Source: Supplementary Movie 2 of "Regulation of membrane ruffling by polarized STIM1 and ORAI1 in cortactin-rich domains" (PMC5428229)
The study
The authors ask what STIM1, a calcium sensor of the endoplasmic reticulum, and ORAI1, a plasma membrane calcium channel, do in plasma membrane ruffling and cell migration. They use cultured cell lines, a channel inhibitor and gene knock-outs.

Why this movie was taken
It is the inhibitor test, paired with a movie of untreated cells. C2C12 cells (mouse myoblasts) on collagen transiently express GFP-tagged cortactin (GFP-CTTN), a cytoskeletal regulator used to follow membrane ruffling. One panel, greyscale: brighter means more GFP-CTTN. Wide-field epifluorescence at 37 °C, in L-15 medium with 10% serum. SKF96365 (10 µM), an inhibitor of store-operated calcium channels, is added during the recording: at 200 s according to the figure legend, with about 3 min filmed afterwards. Images are stated to be every 2 s, so addition should fall near frame 100 of 180 if no frames were dropped. No clock, scale bar or addition mark is visible in the first and last frames.

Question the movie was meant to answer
Does adding SKF96365 affect membrane ruffling, as followed with GFP-cortactin, and if so how and how soon?

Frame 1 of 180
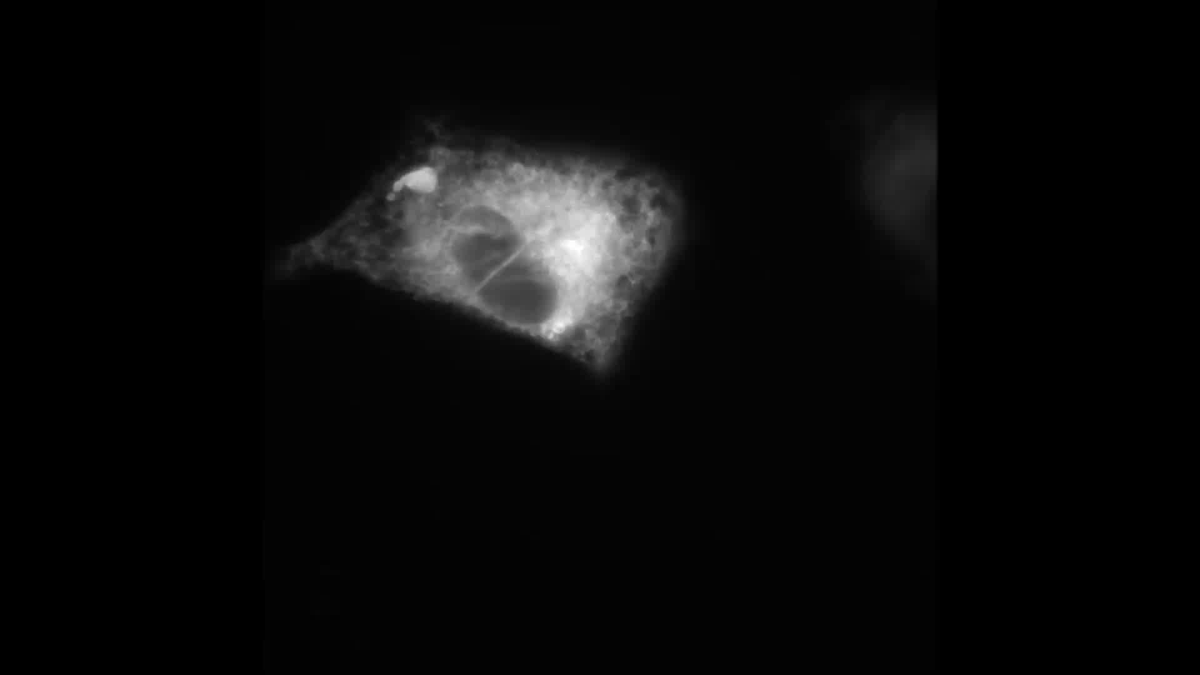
A C2C12 myoblast moves by pushing out thin sheets of membrane driven by Arp2/3-branched actin; where a sheet fails to stick to the collagen it lifts and folds back as a ruffle. Cortactin binds Arp2/3 and F-actin and stabilises the branches, so GFP-CTTN gathers where such actin is dense, although in wide field a folded or thicker region also brightens. ORAI1 lets calcium in when STIM1 senses that the endoplasmic reticulum is depleted, and that calcium could support actin turnover at the edge; in U2OS cells RAC1 acts upstream, sending ORAI1 to the leading edge (PMC7171199). SKF96365 will test whether ruffling needs calcium entry, with the caveat that it also blocks TRPC and other channels (PMC11335422, PMC4908495).

In this opening image the cell is spread and looks polarised, with a broad side opposite a tapering, probably trailing, tail. Most cortactin is in the thick perinuclear cytoplasm, around dark vesicles or vacuoles that exclude it. The nuclear region is dim and crossed by a bright line, either a nuclear fold or cytoplasm between two nuclei. A dense cortactin mass near the tail-side margin may be an aggregate or actin-rich structure. The broad margin carries only a faint, narrow fringe, with no bright ruffle crest; one frame cannot tell whether it is active.

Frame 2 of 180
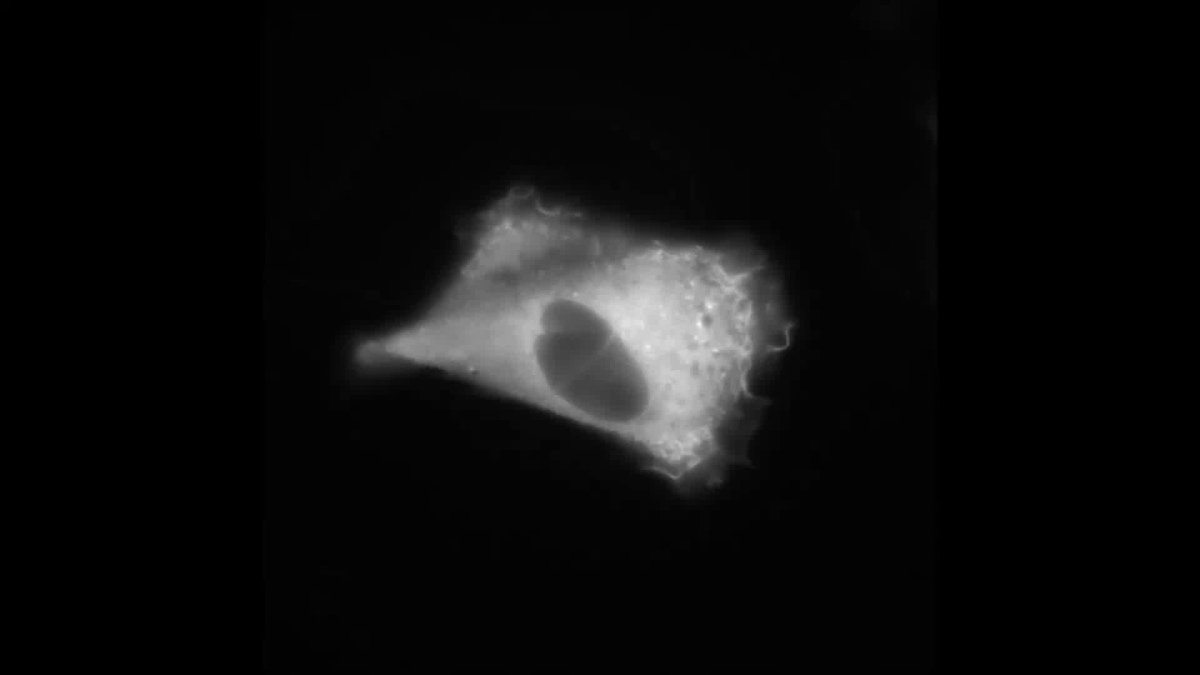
The myoblast is ruffling at its broad front: GFP-CTTN picks out thin, curved crests, including a hooked one at the outer edge, above faint sheets of lamella. These are probably folds of branched actin that lifted off the collagen. A smaller ruffling patch sits on the flank nearer the tail, while the tail and the smooth lower side have none, as expected of a polarised cell. Bright puncta and small dark vesicles behind the front could be endocytic, perhaps macropinosomes from closing ruffles, but a single frame cannot show their origin.

This is not a 2 s change. The whole cell has shifted and its outline encloses nearly half as much area again, the dense cortactin mass and most of the vacuoles are gone, and the neighbour has almost left the field. The similar notched, creased nucleus suggests the same cell at another time, so frame 1 is probably out of sequence and cannot serve as the starting state. The single smooth nuclear outline now favours one folded nucleus. This frame is the better pre-drug baseline.

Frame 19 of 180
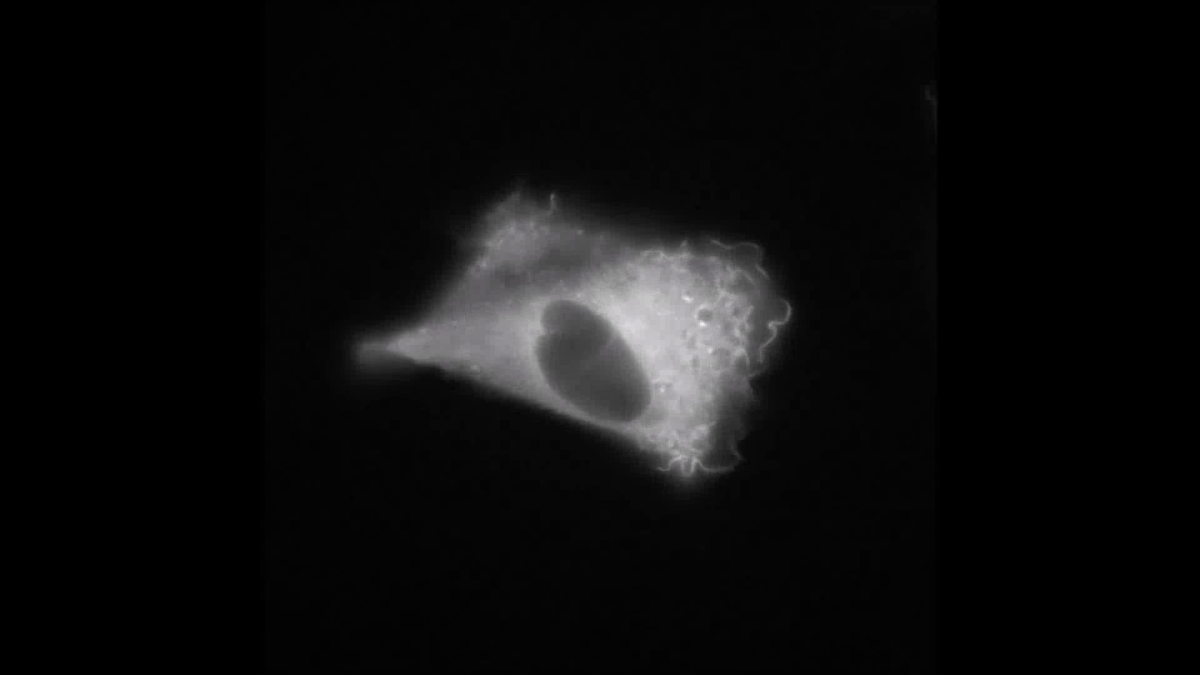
The myoblast keeps ruffling at its broad front without advancing. Over about 34 s, well before the expected drug addition, the nucleus and tail hardly move while the cortactin crests are rebuilt. The hooked crest at the outer edge lengthens step by step into a sinuous line, a new thin crest appears along the front's upper corner by the end, and the crest at the lower corner breaks into wavy folds. Branched actin is probably assembling at the margin and disassembling within tens of seconds, with weak adhesion letting the sheets fold rather than extend. The flank patch quiets, its curved crest reduced to a short spike.

Behind the front, one dark vesicle persists and becomes more clearly rimmed with cortactin; it may be a macropinosome, though I did not see a ruffle close into it. The cell's overall brightness rises and falls by about 5% instead of declining steadily, which points to focus or illumination more than bleaching. Ruffling is therefore better judged by crest shape and turnover than by brightness.

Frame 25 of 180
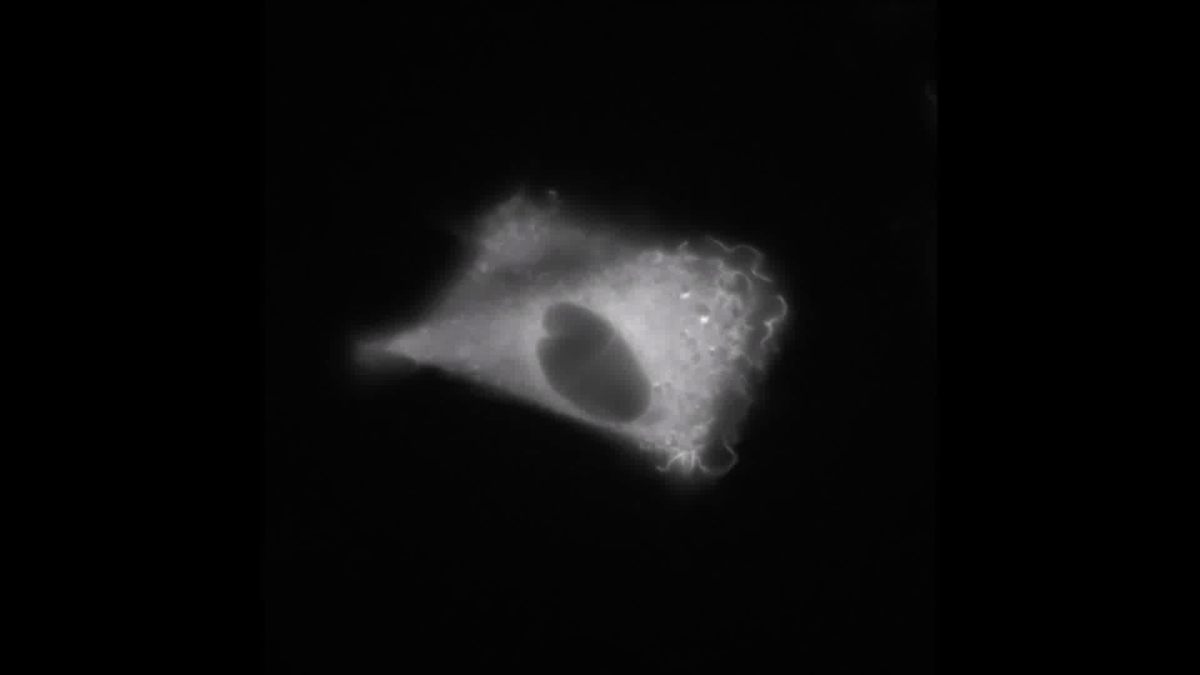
The myoblast keeps remodelling its ruffles while its body stays put, so this roughly 12 s still belongs to the untreated baseline. At the front's upper corner, the thin crest becomes a more continuous scalloped line. The hooked crest beside it shortens from its inner end and draws slightly inward, and at the lower corner a flat crest curls into a deep hook. Neighbouring stretches thus gain and lose cortactin-rich folds independently, which suggests local control of branched actin. The flank spike shrinks to a dot.

The cortactin-rimmed vesicle behind the front loses its dark lumen over about the last 8 s, while the punctum on its side brightens and remains. A macropinosome shrinking or collapsing, with actin assembling on its membrane, would fit; the fluid cargo is not labelled. Movement out of the focal plane is at least as likely, because the whole cell dims by about 7% over the last 4 s and the nuclear crease becomes fainter. This vesicle is therefore weak evidence for endosome turnover.

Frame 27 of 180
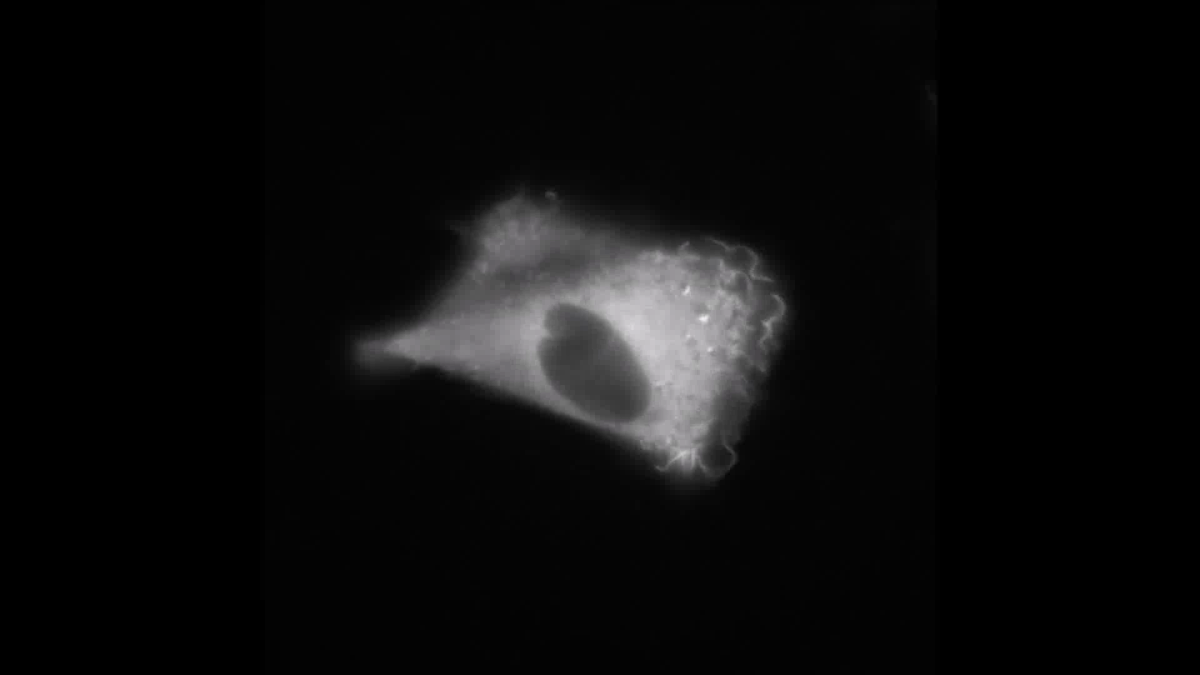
The myoblast is still in its untreated, actively ruffling state, and little changes over these 4 s. Almost nothing happens in the first 2 s. In the next 2 s the front changes more than the nucleus does: the upper corner's scalloped crest now appears to join an inner fold, and the outer crest looks more jagged. Some of this is probably real, local remodelling of cortactin-rich folds, at a speed that branched actin assembly and bending membrane sheets can reach.

A small optical contribution remains, because the nuclear crease, already faint, blurs slightly further within an unchanged, notched outline and the flank dot looks a little broader. The margin neither advances nor retracts.

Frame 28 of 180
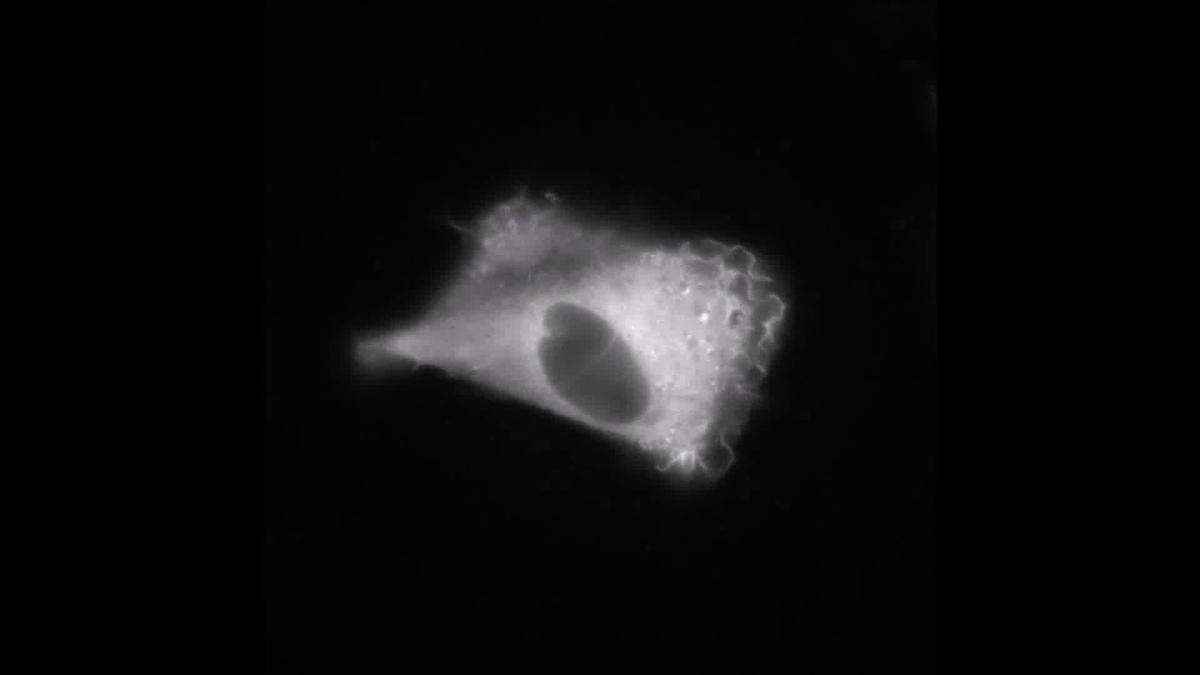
The myoblast is still ruffling in its untreated state, and these 2 s mostly bring another optical plane into view. The nuclear crease, faint in the preceding frames, sharpens within an unchanged, notched outline, and the whole cell brightens by about 10%, neither of which a fold or new protein would do so quickly. Fine structures far from the nucleus sharpen at the same moment: cortactin puncta on the flank patch, and a thin spike on its tail side that is probably a filopodium or retraction fibre.

Just behind the front, a dark, cortactin-rimmed vesicle is now clear where none was obvious. A macropinosome is possible, but a complete one forming in 2 s is less likely than one coming into focus. It lies nearer the edge than the vesicle lost earlier, so it is probably a different one. The front's crests keep their layout, linked into a scalloped network, with no measurable advance. Single-frame gains or losses of structures here are therefore weak evidence about actin.

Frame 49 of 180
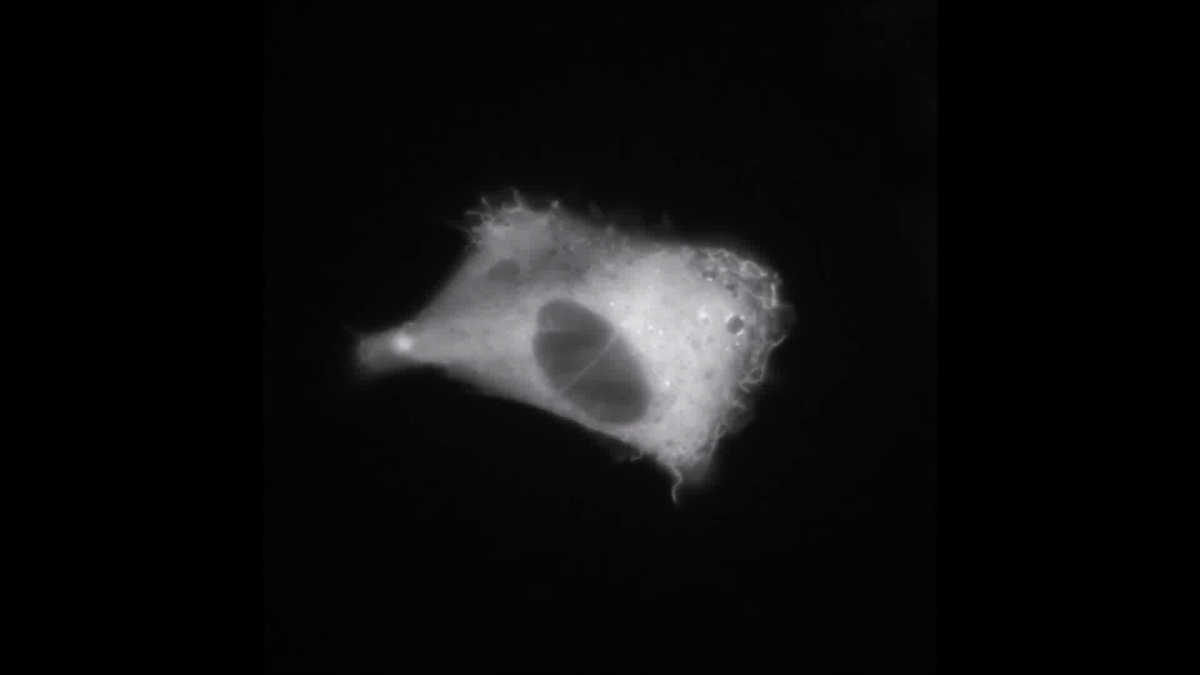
The untreated myoblast keeps ruffling for these 42 s, but its front reorganises instead of advancing. The broad scallops at the upper corner give way to a tighter mesh of cortactin-rich folds, probably as unattached sheets fold back and branched actin reassembles in them. At the lower corner the bright folds and hook disperse, and a thin, wavy process lengthens outward. It could be a narrow ruffle edge or a retraction fibre. The flank patch, quiet earlier, regains several spiky folds, so local ruffling can pause and restart without the drug.

The vesicle behind the front stays visible throughout, becoming rounder and clearer early on, which makes it a real compartment and not just a passing focus effect. Its cortactin rim weakens late, as expected of a macropinosome shedding actin, although focus could contribute and its origin and cargo remain unseen.

A bright cortactin spot emerges at the neck of the tail while the nuclear crease grows longer and clearer and a second nuclear line appears. Because these separate structures sharpen over the same frames, the focal plane has probably drifted and brought an actin-rich or thicker spot at the neck into view; local accumulation is not shown. The nucleus barely shifts.

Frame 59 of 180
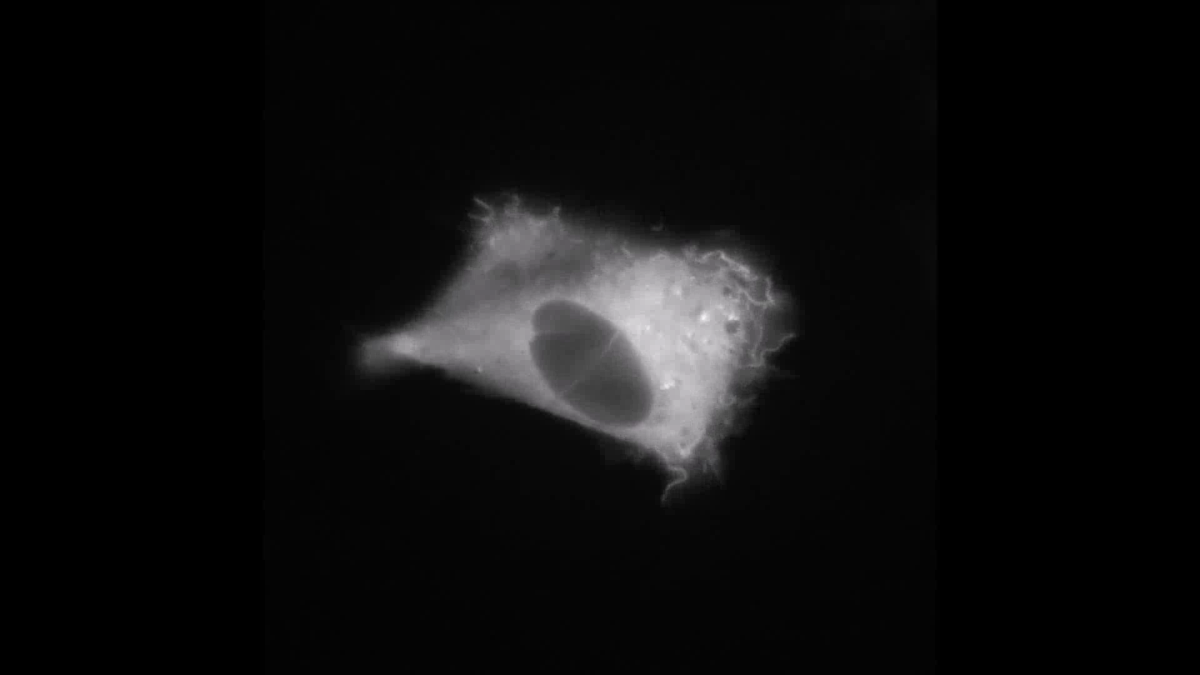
The untreated myoblast goes on turning over its ruffles during these 20 s, still well before the expected drug addition. At the upper front, the tight cortactin mesh loosens into fewer, longer, sinuous crests. Farther down the front, a short crest grows outward into a spike-like edge with a faint sheet beside it, so new branched actin probably pushes membrane out here while older folds come apart. The thin process at the lower corner bends and thickens at its base, behaving more like a flexible ruffle edge than a taut retraction fibre.

Cortactin puncta near the vesicle brighten over several frames and the dark lumen ends smaller and less regular. Actin on an endosome is possible.

The last 4 s add a focus change: the nuclear crease and tail neck blur together while the front's folds sharpen, as expected if the ruffles stand at a different height. The neck's cortactin concentration had begun to dim before that, so it is not a stable build-up.

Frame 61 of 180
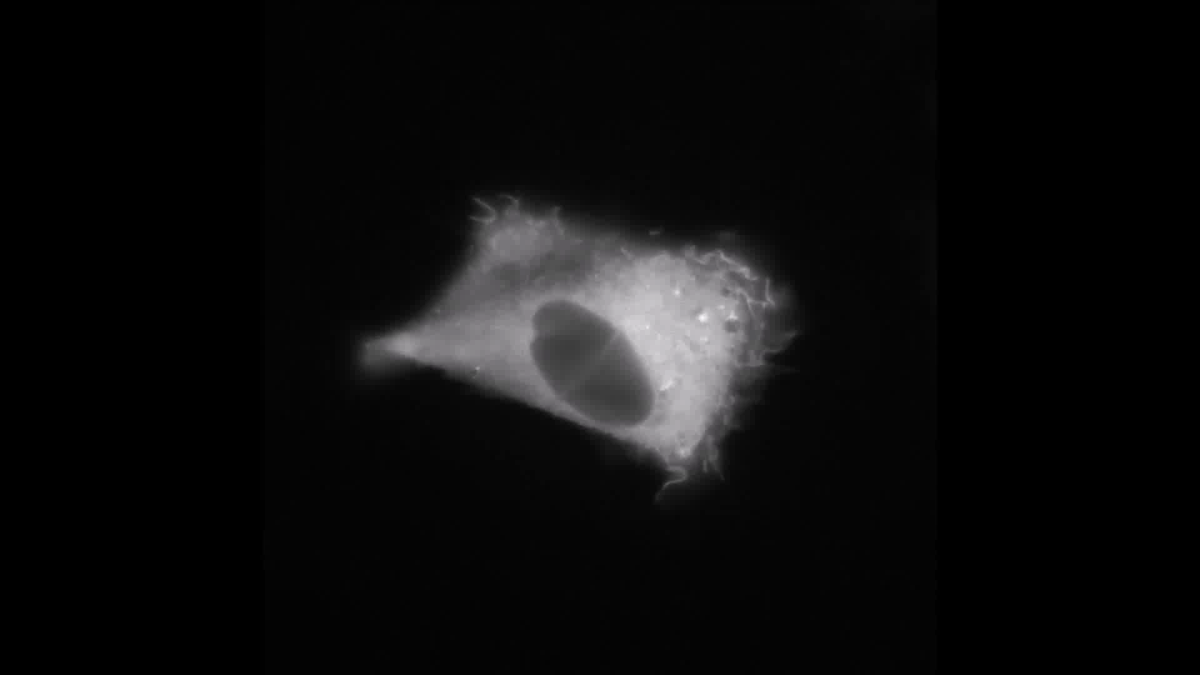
The untreated myoblast is still ruffling without advancing, but most of what differs over these 4 s probably comes from viewing it in a slightly different plane. Almost nothing changes in the first 2 s. In the next 2 s, the nuclear crease blurs from a thin line to a broad, faint band, while cortactin-rich folds on the flank patch and short spikes near the lower corner become crisper. Such distant structures would hardly remodel in step, and the nuclear outline stays the same.

Some movement of flexible membrane may be real. The spike-like edge on the front, which I read as growing outward, loses its single bright line and becomes a fainter, streaked sheet; it may be folding over or simply leaving focus. At the lower corner, the thin process swings its tip toward the tail, more like a loose ruffle edge than an anchored fibre. The vesicle and its neighbouring cortactin puncta persist, so they are not products of one focal plane.

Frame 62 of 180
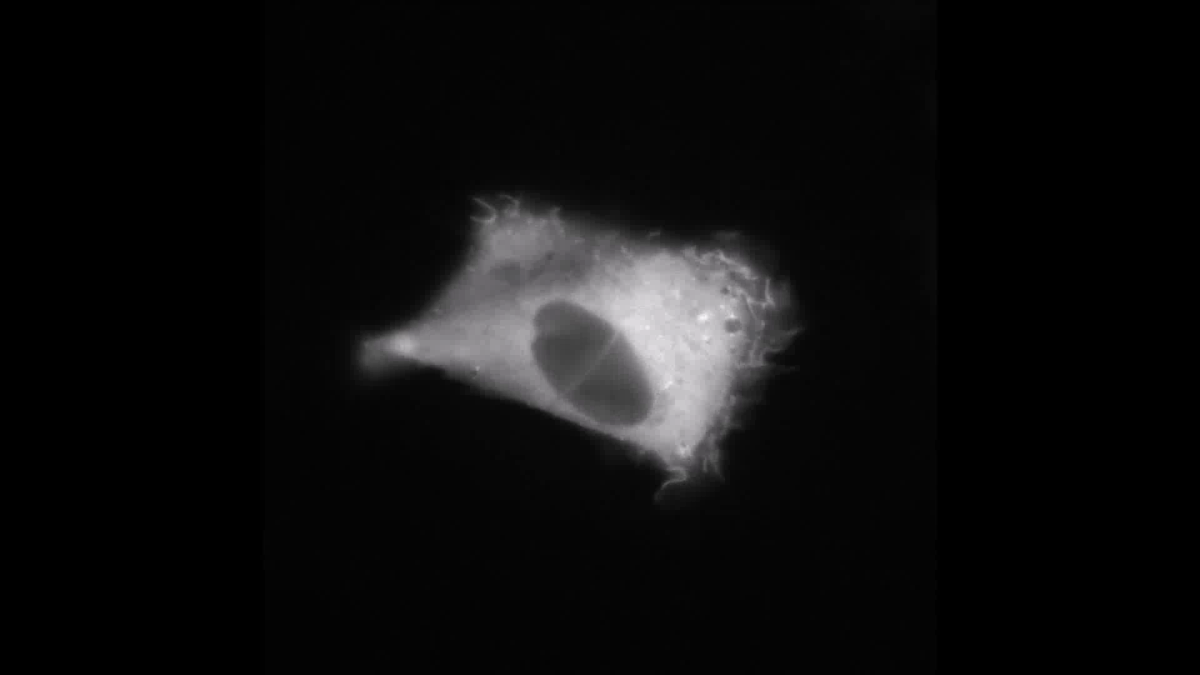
The untreated myoblast is still ruffling at its front with no measurable advance, and these 2 s mainly reverse the last focus change. The nuclear crease sharpens again into a thin line within the same notched outline, while the cortactin puncta behind the front fade together and the dark vesicle beside them becomes rounder and clearer. Actin leaving several separate puncta at once is less likely than their lying slightly above or below the plane now in view. Their brightness, including the earlier brightening I linked to endosomal actin, is therefore weak evidence of recruitment.

The crests along the upper front and flank patch keep their layout. The thin process at the lower corner still has its tip turned toward the tail despite the refocus, which supports real bending of loose membrane. The streaked edge farther up the front has not regained a single bright line, so folding of that sheet is now somewhat more likely than simple defocus.

